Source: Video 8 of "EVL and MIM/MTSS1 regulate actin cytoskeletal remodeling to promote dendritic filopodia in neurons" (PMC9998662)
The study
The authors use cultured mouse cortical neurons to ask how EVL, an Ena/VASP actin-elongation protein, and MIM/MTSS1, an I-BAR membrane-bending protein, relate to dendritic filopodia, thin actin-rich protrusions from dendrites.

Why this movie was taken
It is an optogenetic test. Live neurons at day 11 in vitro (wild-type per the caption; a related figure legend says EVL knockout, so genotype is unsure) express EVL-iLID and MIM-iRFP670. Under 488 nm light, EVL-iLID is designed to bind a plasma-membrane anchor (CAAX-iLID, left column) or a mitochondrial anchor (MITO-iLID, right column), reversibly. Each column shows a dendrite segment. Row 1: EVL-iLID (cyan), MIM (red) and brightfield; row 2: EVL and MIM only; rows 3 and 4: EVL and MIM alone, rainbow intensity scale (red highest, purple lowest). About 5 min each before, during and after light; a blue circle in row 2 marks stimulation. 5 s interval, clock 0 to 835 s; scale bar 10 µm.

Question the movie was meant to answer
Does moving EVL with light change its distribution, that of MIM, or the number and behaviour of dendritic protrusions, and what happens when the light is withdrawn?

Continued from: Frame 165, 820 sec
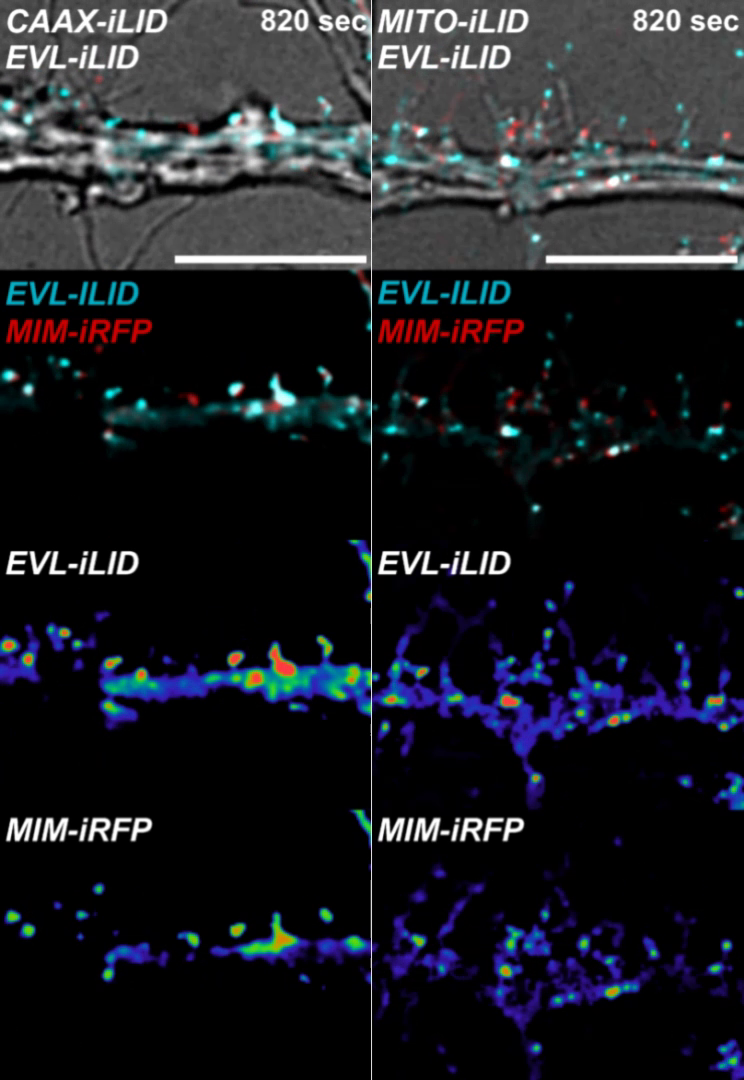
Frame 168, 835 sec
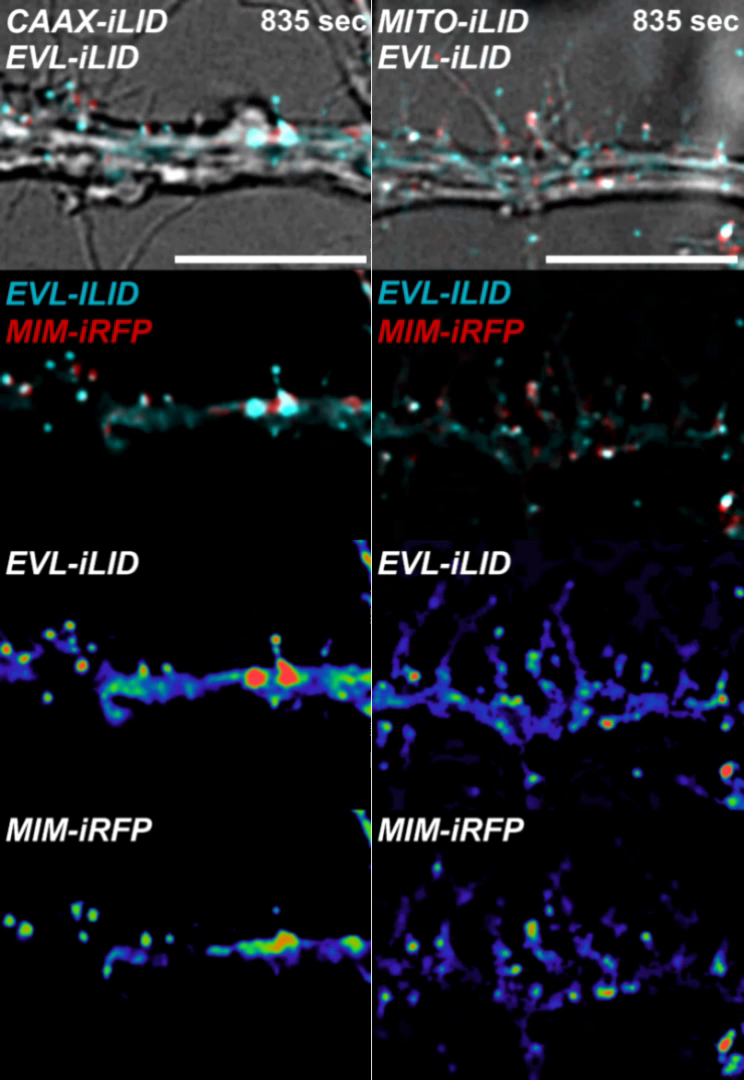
In the dendrite with the membrane anchor, EVL extends outward once more: the pointed extension recedes into the shaft cluster by 825 s, then an EVL spot appears just outside by 830 s and stands about 2 µm from the cluster at 835 s, joined by a thin EVL shank. MIM stays mainly at the base, with a faint spot at the tip. This fits filament elongation from a MIM-rich site, though refilling remains possible. Neighbouring paired spots peak at 825–830 s and fade, so cycling continues. Shaft EVL has lost more than half of its light-induced rise.

In the other dendrite, EVL still shows no return to dense rods. It traces processes up to about 5 µm long, while a MIM cluster re-forms among them with some EVL. Long protrusions are again somewhat more numerous than late in the light.

Overall, the movie best supports reversible mitochondrial capture of EVL without matching MIM capture. During that capture long protrusions became few while short ones and MIM foci near the margin remained; after release EVL returned first and some length followed. Paired foci cycled before, during and after light in the membrane-anchor dendrite. One dendrite per condition cannot establish an effect on protrusion number.

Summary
Dendritic filopodia need bent membrane, which MIM can supply, and elongating actin filaments, which EVL promotes. Before light (0 to about 300 s), EVL and MIM already met, separated and reassembled at dendrite margins within tens of seconds, and both filled a 2 µm finger at 15 s. Under light (about 300–600 s), the mitochondrial anchor captured EVL on dense, mitochondrion-like rods by 325–355 s; MIM mostly stayed separate. EVL then drained from that dendrite's protrusions. Protrusions reaching 3 µm fell from about seven to two or three by 420–435 s and stayed few, while short ones remained. With the membrane anchor, shaft EVL rose about 2.5-fold, half of it by 335 s, and paired foci became fingers by 355 s. Outgrowths came and went; spots carrying both proteins travelled to about 4 µm at 365–390 s and 3.5 µm at 595–620 s. After light-off, the rods lost most of their EVL by 635 s, and EVL refilled the protrusions. Shaft EVL in the membrane-anchor dendrite fell steadily, losing more than half its rise by 835 s.

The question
Partly. EVL redistribution to mitochondrion-like bodies is clear and reversible (compare 0, 355, 500, 695 and 835 s). No mitochondrial marker is shown here, but in the study's Video 6 light draws EVL onto rods that coincide with the visible mitochondrial anchor. Membrane recruitment is supported by the light-timed rise and slow fall of shaft EVL, although membrane and cytoplasm cannot be separated. MIM did not follow EVL onto the rods, but it weakened by more than half about 2 µm from that shaft late in the light and partly recovered afterwards; near the margin it changed little. In the membrane-anchor dendrite, EVL-bearing foci beyond the margin became several times more numerous, while MIM there rose only modestly, and brightfield protrusions did not clearly increase. Paired outgrowth also occurred before and after light. Fewer long protrusions during mitochondrial capture suggest that EVL sustains length, with only partial recovery by 835 s. One dendrite per condition, ordinary turnover, tilting out of focus and reloading of standing filopodia leave an effect on number unproven.

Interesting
1. MIM marks a lasting site in the mitochondrial-anchor shaft that EVL visits and leaves (0–300 s, then 590–820 s). It could be a membrane compartment or a cluster of overexpressed MIM. Persistence is fairly certain, identity unknown. Endosome and membrane markers with endogenously tagged MIM would test this.

2. After release, EVL fills protrusions two to three times more strongly than at baseline (695–835 s versus 0–300 s). Freed EVL might bind accumulated barbed ends, but in Video 6 EVL mutants, including one made to lack actin polymerisation, also stay brighter on their dendrites after light. EVL drawn in from elsewhere during capture, or a label brightened by blue light, may therefore contribute. Confidence in the excess is good, in its cause low. The same label on an inert binding partner, with an actin reporter, would separate these.

3. MIM rides at or just behind the tip of some extending processes (365–390, 605–620 and 645–665 s), where it might stabilise the membrane or travel with the tip, beyond any role at initiation. At 645–700 s the process outlasts both proteins, so they may mark the extending phase. MIM's presence there is moderately certain, its function a guess. Super-resolution imaging and I-BAR mutants defective in membrane binding could test it.

